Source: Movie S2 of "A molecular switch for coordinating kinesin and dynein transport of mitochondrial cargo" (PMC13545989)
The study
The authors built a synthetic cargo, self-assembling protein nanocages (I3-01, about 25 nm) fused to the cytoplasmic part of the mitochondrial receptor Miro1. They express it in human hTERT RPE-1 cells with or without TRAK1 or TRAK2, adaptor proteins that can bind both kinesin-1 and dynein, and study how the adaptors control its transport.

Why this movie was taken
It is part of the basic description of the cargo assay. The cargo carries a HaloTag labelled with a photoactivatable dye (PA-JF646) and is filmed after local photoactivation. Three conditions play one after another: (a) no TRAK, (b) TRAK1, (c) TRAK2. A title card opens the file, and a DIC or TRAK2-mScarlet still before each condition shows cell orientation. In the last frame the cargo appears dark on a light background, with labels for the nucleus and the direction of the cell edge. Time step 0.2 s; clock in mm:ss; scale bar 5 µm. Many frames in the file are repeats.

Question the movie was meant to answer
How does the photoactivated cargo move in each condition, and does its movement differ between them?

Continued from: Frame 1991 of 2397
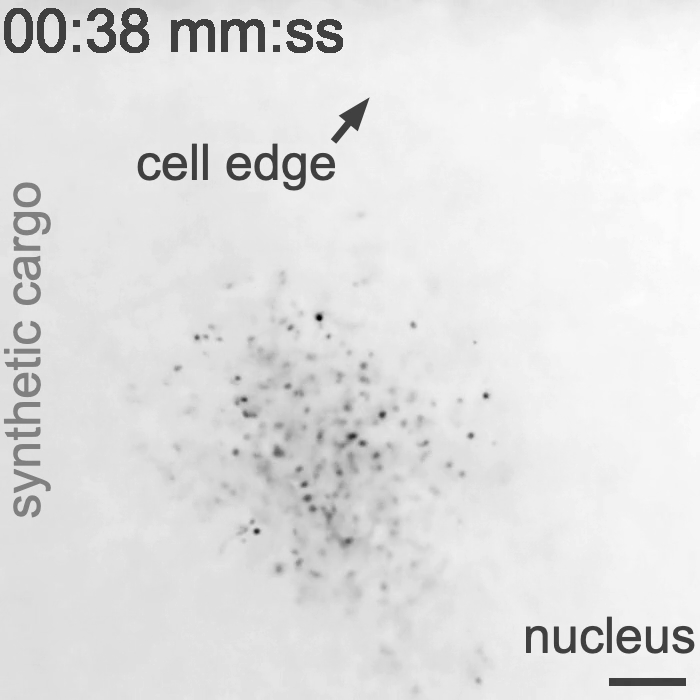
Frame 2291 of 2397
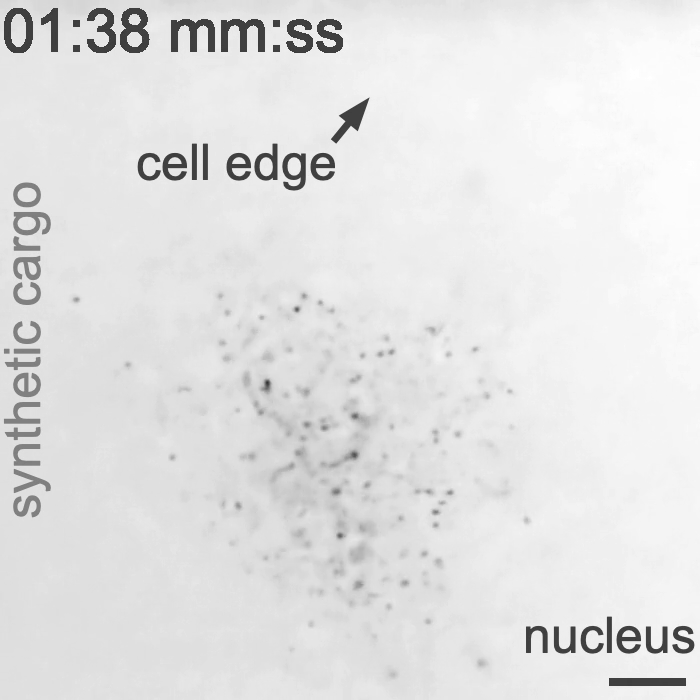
The TRAK2 cages remain spread around the activation site, with no clear net shift toward the nucleus or the cell edge. From 38 to 98 s the cloud thins through dilution and bleaching, yet most puncta stay within about 10-12 µm of the site, and puncta followed from frame to frame show no average drift. The TRAK1 cell had largely cleared its site by a similar age.

Individual cages do look track-associated: lines of puncta and short streaks appear at 48 s, 78 s and 98 s, each in a different place and orientation. Their turnover within 10 s suggests cages transiently occupying microtubules, perhaps running, though organelle tubules could also align them. Straight excursions of about 3-5 µm point both ways, with no clear excess toward the edge, so kinesin-1 and dynein could take turns on TRAK2 cages, or engage only briefly. In so crowded a cloud some of these excursions may be different puncta mistaken for one.

Puncta become somewhat more frequent a few micrometres from the juxtanuclear TRAK2 cluster after 60 s, by diffusion or dynein runs. A nearly fixed spot sits at the cluster itself without lasting growth. Because it was there within seconds of activation, it was not delivered from the site.

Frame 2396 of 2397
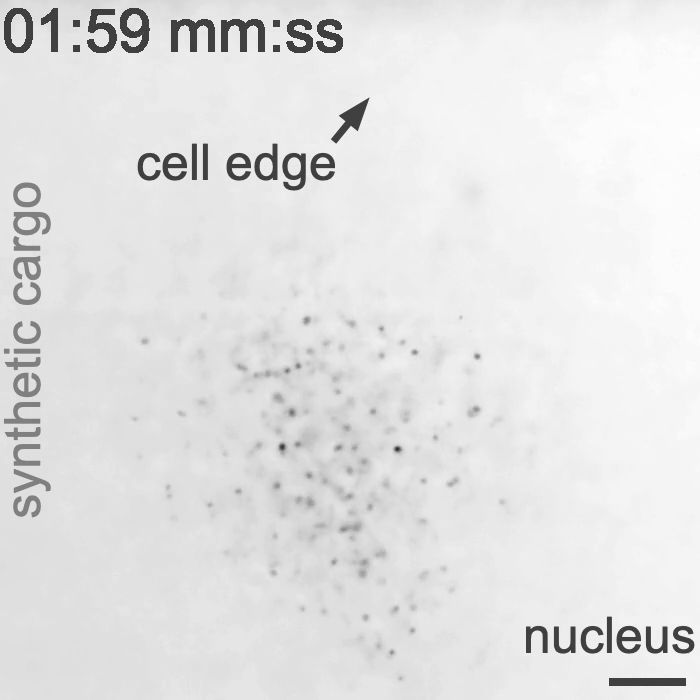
The TRAK2 cages finish the two minutes still centred near their activation site, with no sustained drift toward the nucleus or the cell edge. From 98 to 119 s puncta exchange positions throughout the cloud, and new rows about 4-6 µm long form at 112 s and 119 s, which supports brief association with curved microtubules. One well-isolated cage moves about 4 µm almost straight toward the nuclear side between 103 and 110 s, at about 0.6 µm/s, probably carried by dynein. With the earlier outward run, this supports alternating kinesin-1 and dynein activity, or short engagements separated by diffusion, as the source of lively local movement without net displacement.

No lasting focus forms where TRAK2 was concentrated, and the nearly fixed spot there is gone by 119 s; it may have moved, bleached or left focus. A weak dynein bias could still build that cluster slowly. In another movie from this study, cargo in TRAK2 cells does gather beside the nucleus, disperses when microtubules are removed, and has re-formed by 20 minutes after they are allowed to regrow.

Across these three cells, only TRAK1 clearly shifts cargo outward; TRAK2 looks closer to no TRAK at population level, but a few of its cages make longer runs, in both directions.

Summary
Miro1-coated nanocages move according to whether an adaptor links them to motors, and which one. Without TRAK, the activated pool broke into puncta within 3 s and widened slowly, with most puncta within about 9 µm of the site at 16 s and 11 µm at 68 s. This fits diffusion at about 0.1-0.2 µm²/s. The cloud stayed around its site to 01:59, its middle about 2.5 µm to the roomier nuclear side, with no measurable drift of individual puncta. With TRAK1, a few puncta lay near the TRAK1-rich tip by 22-30 s and a trail led there by 60 s. By 119 s the site had largely emptied and puncta had become more numerous toward the tip. One cage ran about 11 µm outward at about 1.1 µm/s. Kinesin-1 on outward-pointing microtubules is the likeliest driver, although neither was labelled. With TRAK2, cages spread in all directions by 38 s and remained around the site at 119 s, without collecting at the juxtanuclear TRAK2 cluster. A few cages ran several micrometres, some outward and some inward, and one appeared to do both. Bleaching and loss of focus also thinned every cloud.

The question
The movie answers it for these three cells. Net redistribution clearly differs: no-TRAK cages disperse without directed drift (frames 286-876), TRAK1 cages shift toward the cell edge (frames 1041-1636, clearest at 1341 and 1636), and TRAK2 cages spread without sustained net direction (frames 1801-2396). Followed at 0.8 s intervals, isolated straight excursions were mostly outward with TRAK1 (20 out, 4 in) and mixed with TRAK2 (9 out, 11 in). The clearest TRAK2 case ran out at about 1.2 µm/s from 4 to 11 s and apparently back at about 1 µm/s from 14 to 19 s. Bidirectional TRAK2 transport is therefore seen in individual cages, but how common it is remains open: at this interval short straight excursions were no more frequent than diffusing puncta would give by chance, in any condition. The longest isolated excursions were about 4 µm without TRAK, 9 µm with TRAK2 and 11 µm with TRAK1. Each condition is one cell of different shape. Tracking at the full 0.2 s interval across many cells would settle the frequencies.

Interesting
1. Rows of puncta appear even without added TRAK (00:16), and isolated puncta reach about 15 µm into the lamella from 00:42. Endogenous TRAK, or actin motors such as Myo19, which Miro recruits to mitochondria [PMC5793800], might engage cages; alignment between organelles or stray activation is also possible. No long run was found there, so confidence is low. Full-rate tracking, TRAK1/2 knockout and nocodazole would test this.

2. TRAK2 is concentrated beside the nucleus, yet activated cages do not gather there within two minutes. A weak dynein bias could build the cluster slowly. Movie S1 of the same study supports this: cargo in TRAK2 cells forms a perinuclear focus that is lost in nocodazole and is back by 20 minutes of washout. In other cells TRAK2 also draws mitochondria toward the nucleus, dependent on Miro1 [PMC5793800]. In cell lysates, by contrast, most TRAK2 runs go to plus ends, and minus-end runs increase with LIS1 [PMC8319186]. Dynein inhibition, altered LIS1 levels and longer imaging would help.

3. TRAK1 itself forms a sharp cap, but by the end activated cages occupy the cap and the 7 µm behind it at similar density. Microtubules may end throughout this zone, membranes may capture cages, or two minutes may be too short for packing; cages activated elsewhere stay invisible. Confidence is moderate for the position, low for the cause. Microtubule-end and membrane markers, with photoactivation near the tip, could distinguish these.

